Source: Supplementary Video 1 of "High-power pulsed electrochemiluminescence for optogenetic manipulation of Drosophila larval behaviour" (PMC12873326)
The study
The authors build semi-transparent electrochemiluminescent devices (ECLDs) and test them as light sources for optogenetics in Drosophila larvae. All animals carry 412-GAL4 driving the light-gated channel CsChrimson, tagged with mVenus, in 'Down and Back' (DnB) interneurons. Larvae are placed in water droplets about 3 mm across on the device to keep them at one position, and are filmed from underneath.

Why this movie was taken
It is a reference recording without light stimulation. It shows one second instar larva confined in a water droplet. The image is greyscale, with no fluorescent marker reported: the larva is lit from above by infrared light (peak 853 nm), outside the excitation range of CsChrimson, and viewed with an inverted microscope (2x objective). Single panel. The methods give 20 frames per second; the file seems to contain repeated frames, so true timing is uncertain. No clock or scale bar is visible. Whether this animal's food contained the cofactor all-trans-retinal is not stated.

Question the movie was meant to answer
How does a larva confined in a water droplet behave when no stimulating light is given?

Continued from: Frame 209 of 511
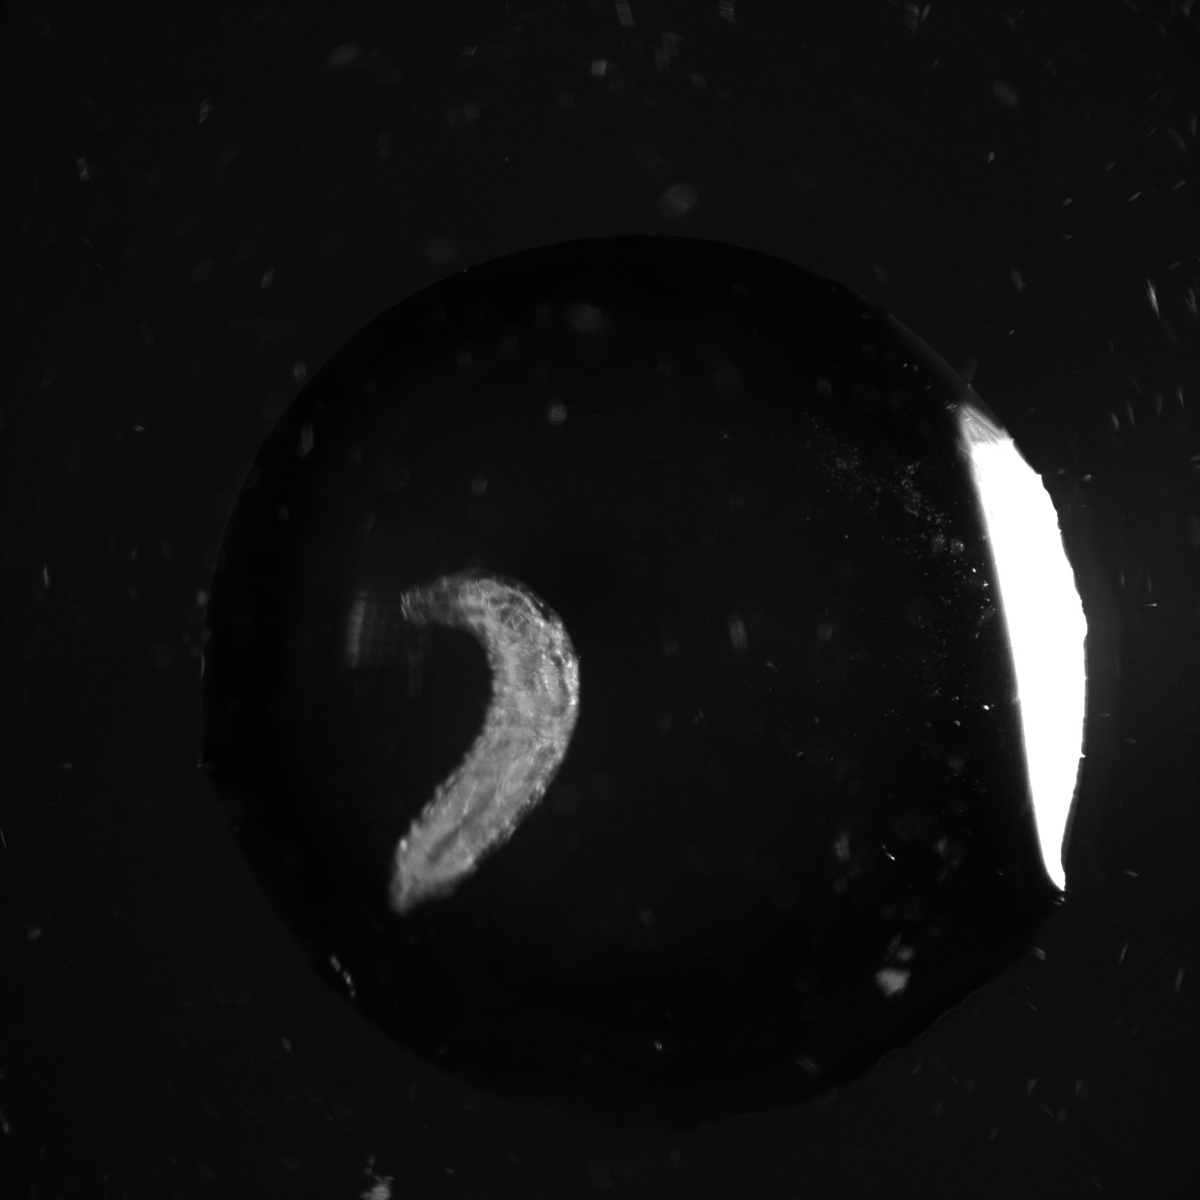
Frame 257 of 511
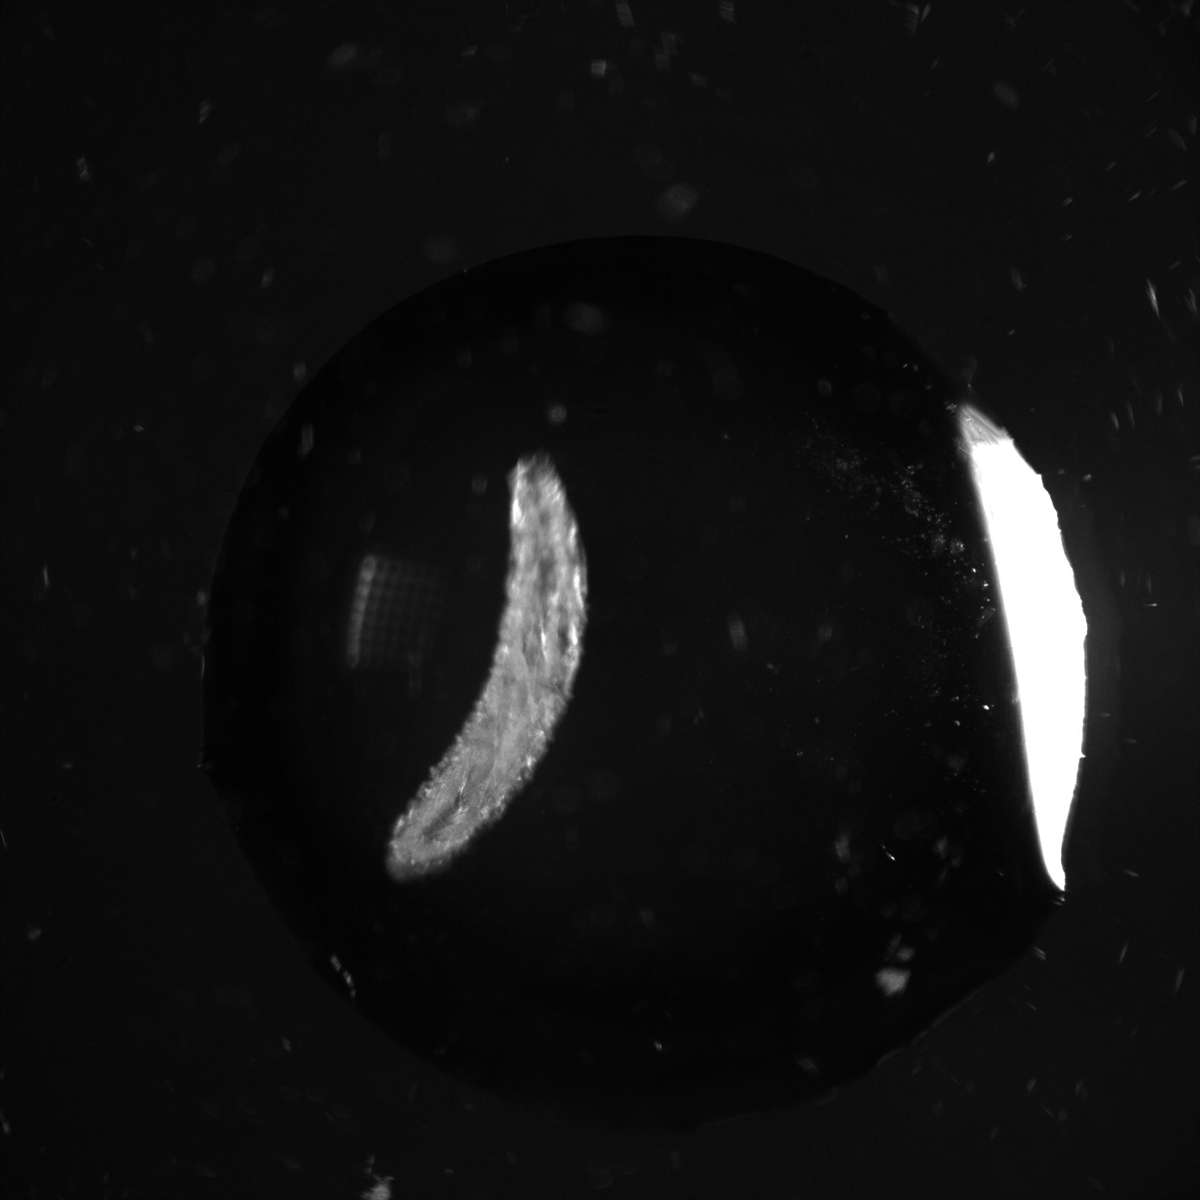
The larva completes the C-bend, now almost U-shaped, and then releases it from the head backward, the reverse of the previous C-bend's tail-to-head unwinding. The rear keeps swinging inward, and the posture holds for about 25 frames. The front then uncurls, the mid-body follows, and the rear is still hooked when the front is nearly straight. The rear swings out last, leaving a shallow bow. One-sided contraction has probably passed into the rear segments and faded behind the front ones, so bends can be released from either end without stimulating light.

The slim front tip draws in and blunts as uncurling begins, then extends again, probably by telescoping; overall length changes little. While it is extended, two dark rods converge on a pair of bright points at its squared end. These fit the paired mouth hooks and head sensory lobes seen face on, whereas the small knob at the opposite end is the spiracles. The larva has thus turned from profile to face view since the last C-bend, about a quarter turn, and this bend is probably sideways. No complete roll is visible.

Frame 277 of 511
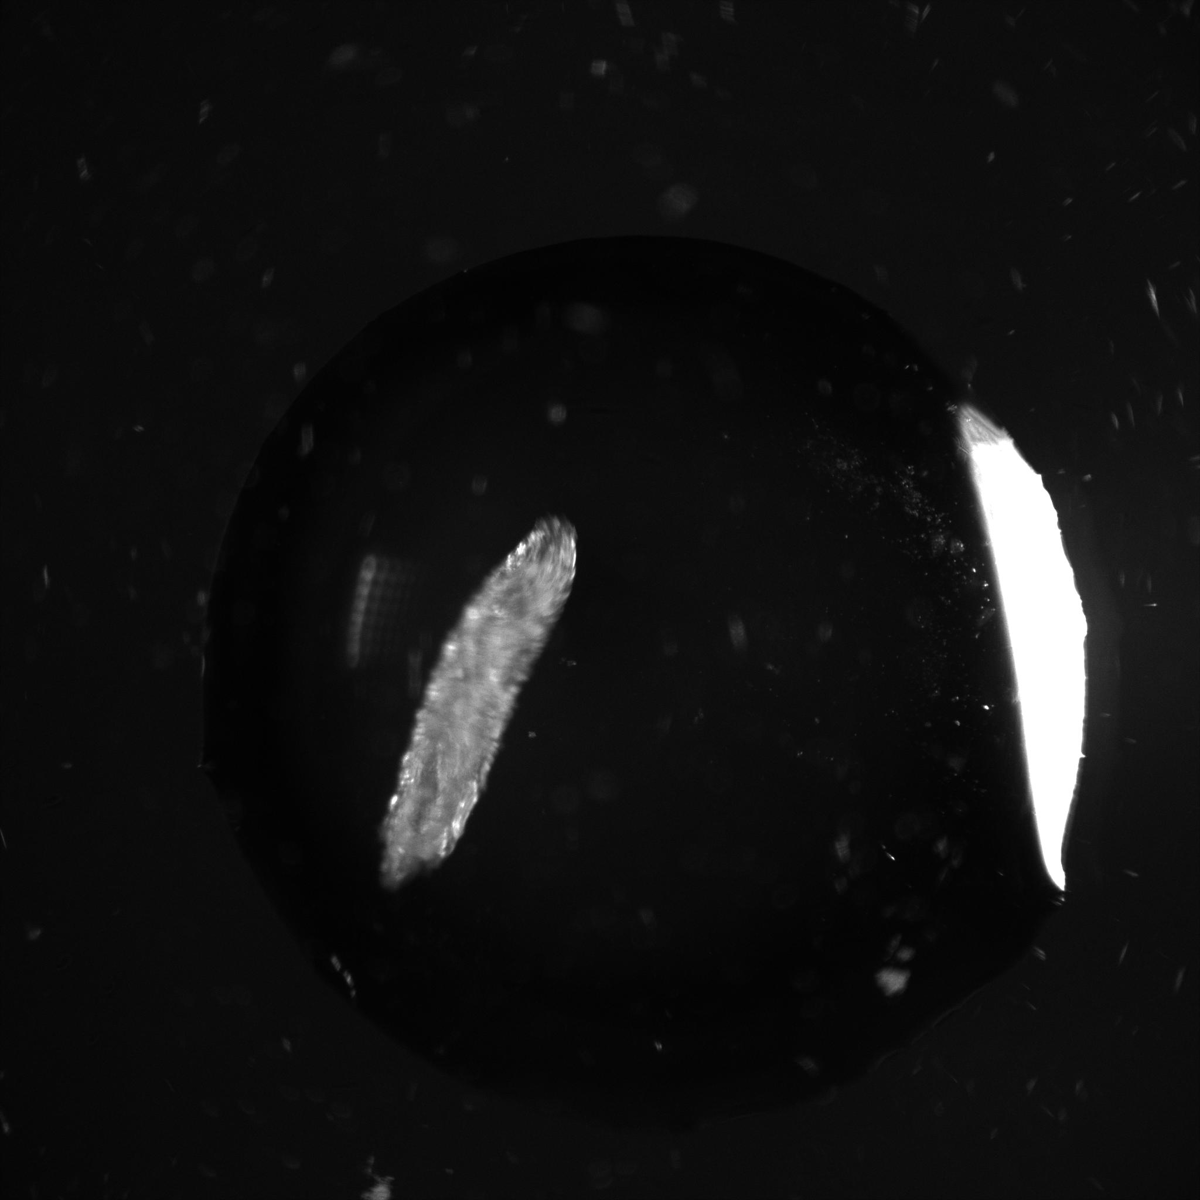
The larva stretches, shortens again and pushes its remaining curvature out through its slimmer, more mobile head end. That end first extends and the bow eases. Its narrow tip then kinks toward the concave side and draws in, while the trunk straightens from the tail upward. The last small hook is released quickly, and the tip swings to the other side. One-sided contraction has probably faded in the trunk and persisted longest in the head segments, before the opposite muscles took over or elastic recoil overshot.

The tail hardly moves, perhaps braced by the droplet's nearby edge or the floor. The body ends about a fifth shorter and slightly wider than when stretched, as expected if longitudinal muscles on both flanks contract around a fixed volume of fluid, though tilt could contribute. The retracting slim tip is the head drawing into the thorax. Shifting internal lines allow slight twist; no roll is visible.

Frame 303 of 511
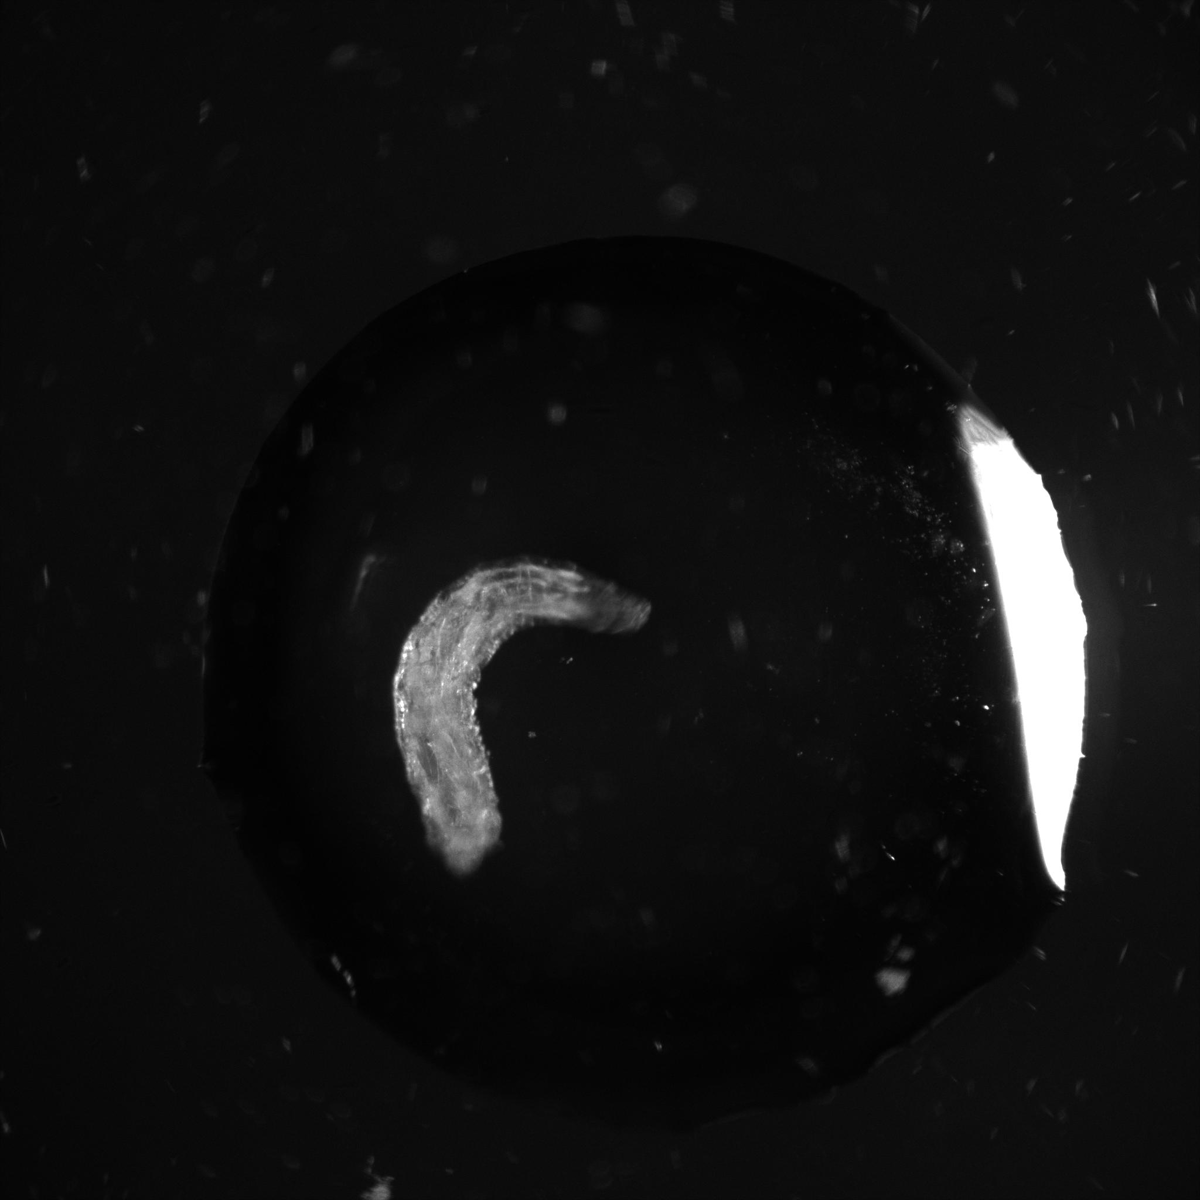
The larva turns the last swing of its head into a new C-bend, and because curvature deepens well past straight, active contraction of the opposite muscles now looks likelier than the elastic overshoot I had allowed. The head end flexes first and fast, curvature enters the mid-body, and the animal then largely holds the curve while its tail drifts slowly inward. The tail probably moves late because contraction is still spreading into its segments, though recoil in water could also carry it.

The body also lengthens and narrows as it bends, and the head slides out as a translucent cone. Muscles on the stretched flank have probably relaxed, letting internal fluid extend the segments. Lines running along the front trunk could be tracheae or muscle. The spiracles start near one edge of the tail and move toward its middle, so the body rocks slightly about its long axis as it bends. Finally, the tip eases slightly outward, perhaps the start of release. The bend points the opposite way from the previous C, with no complete roll visible.

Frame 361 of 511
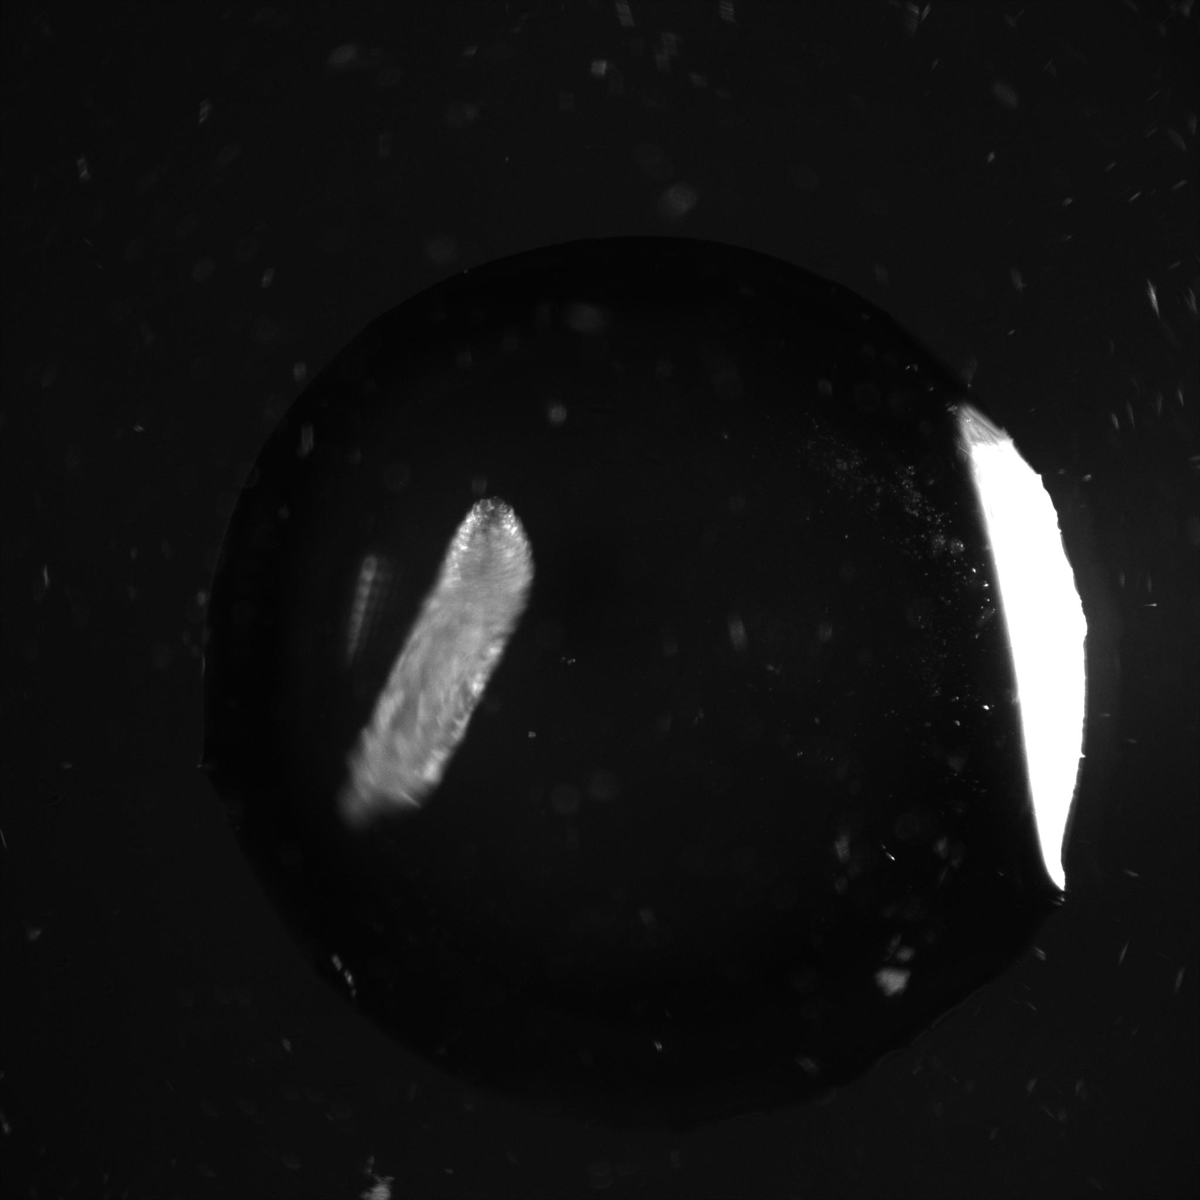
The larva releases its C-bend, stretches, then retracts and bends again the same way, so successive bends need not alternate. The head's slight outward easing was indeed the start of release: it swings steadily outward and extends until the body is long, narrow and nearly straight, while the tail barely moves. The muscles on the concave flank are probably relaxing, with fluid pressure pushing out the front segments.

The slim head then draws back, and the body thickens and curves into a short, hooked C, suggesting contraction on both flanks that is stronger on the concave side. Finally, the larva straightens quickly: the tail swings out and the head cone is replaced by a rounded end. The body is now about a third shorter than at full stretch and about a quarter wider, as expected if longitudinal muscles squeeze a fixed fluid volume, though tilt may exaggerate this. The spiracles move from mid-tail to one edge during the final straightening, so the body also turns partly about its long axis. No complete roll is visible.

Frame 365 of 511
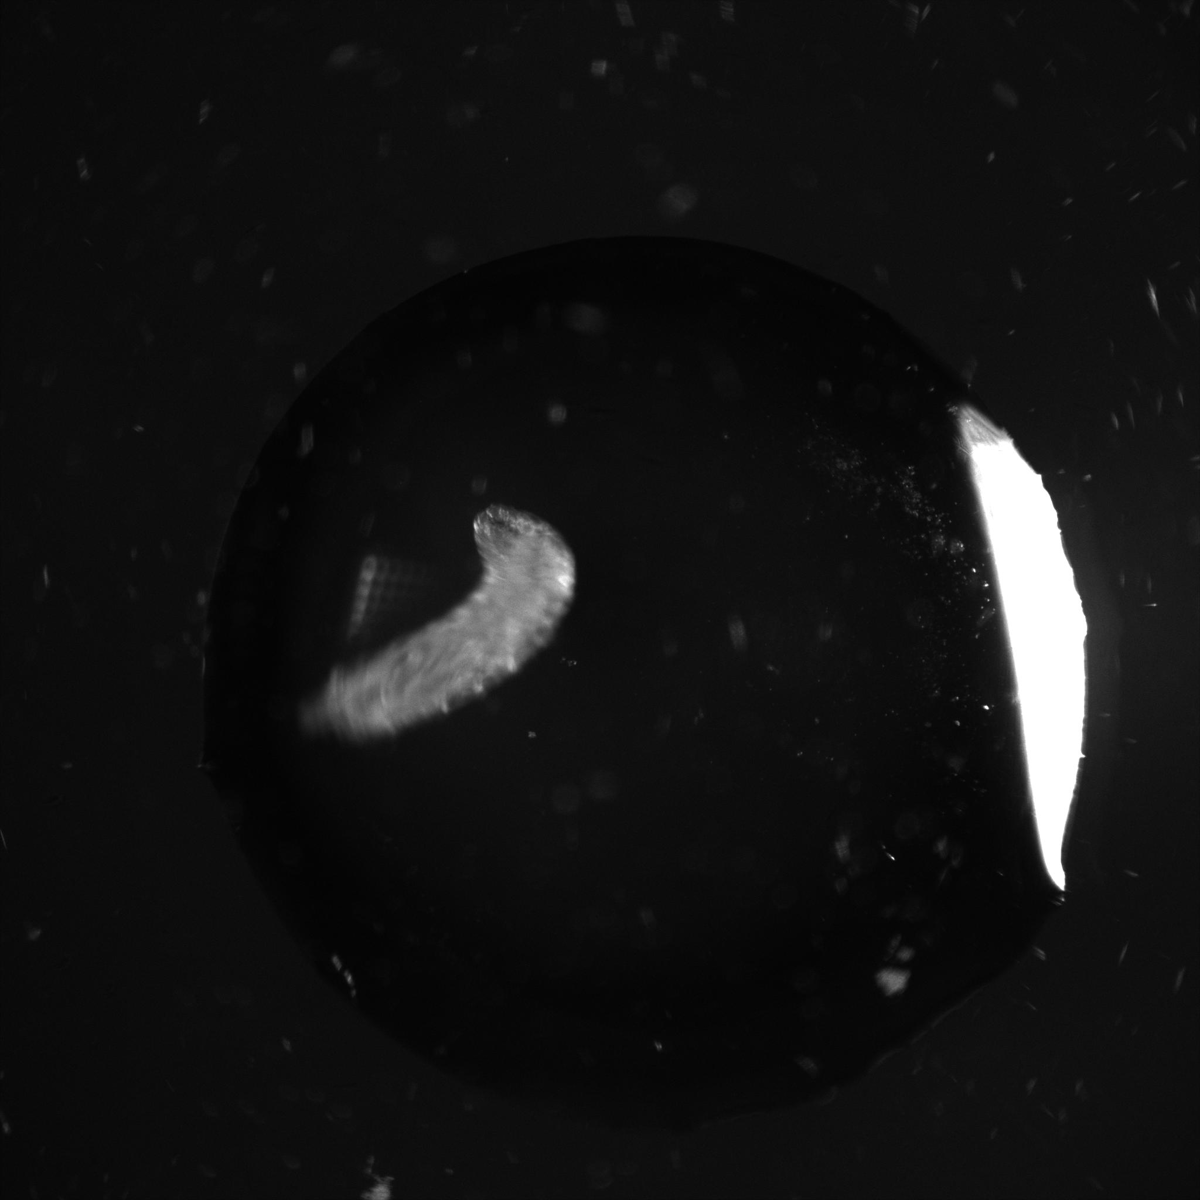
The larva switches sides and snaps its front third into a hook, opposite to its last two bends and toward the nearer water edge. Longitudinal muscles on that side have probably contracted strongly in a few front segments while the other side stretched. Midline length hardly changes, which favours one-sided contraction over renewed general shortening.

The bend builds over only four frame steps. The head tip turns but stays almost in place, while the shoulder bows outward and the nearly straight rear swings inward at the same time. The rear probably moves as a passive lever around the front hinge: with little grip in water, bending torque rotates both parts of the body. This is less clearly a head-to-tail wave than the earlier C-bends.

The front end remains blunt, with a mottled centre ringed by folds, consistent with a retracted head, while the spiracles persist as a small knob at the tail. No complete roll is visible.

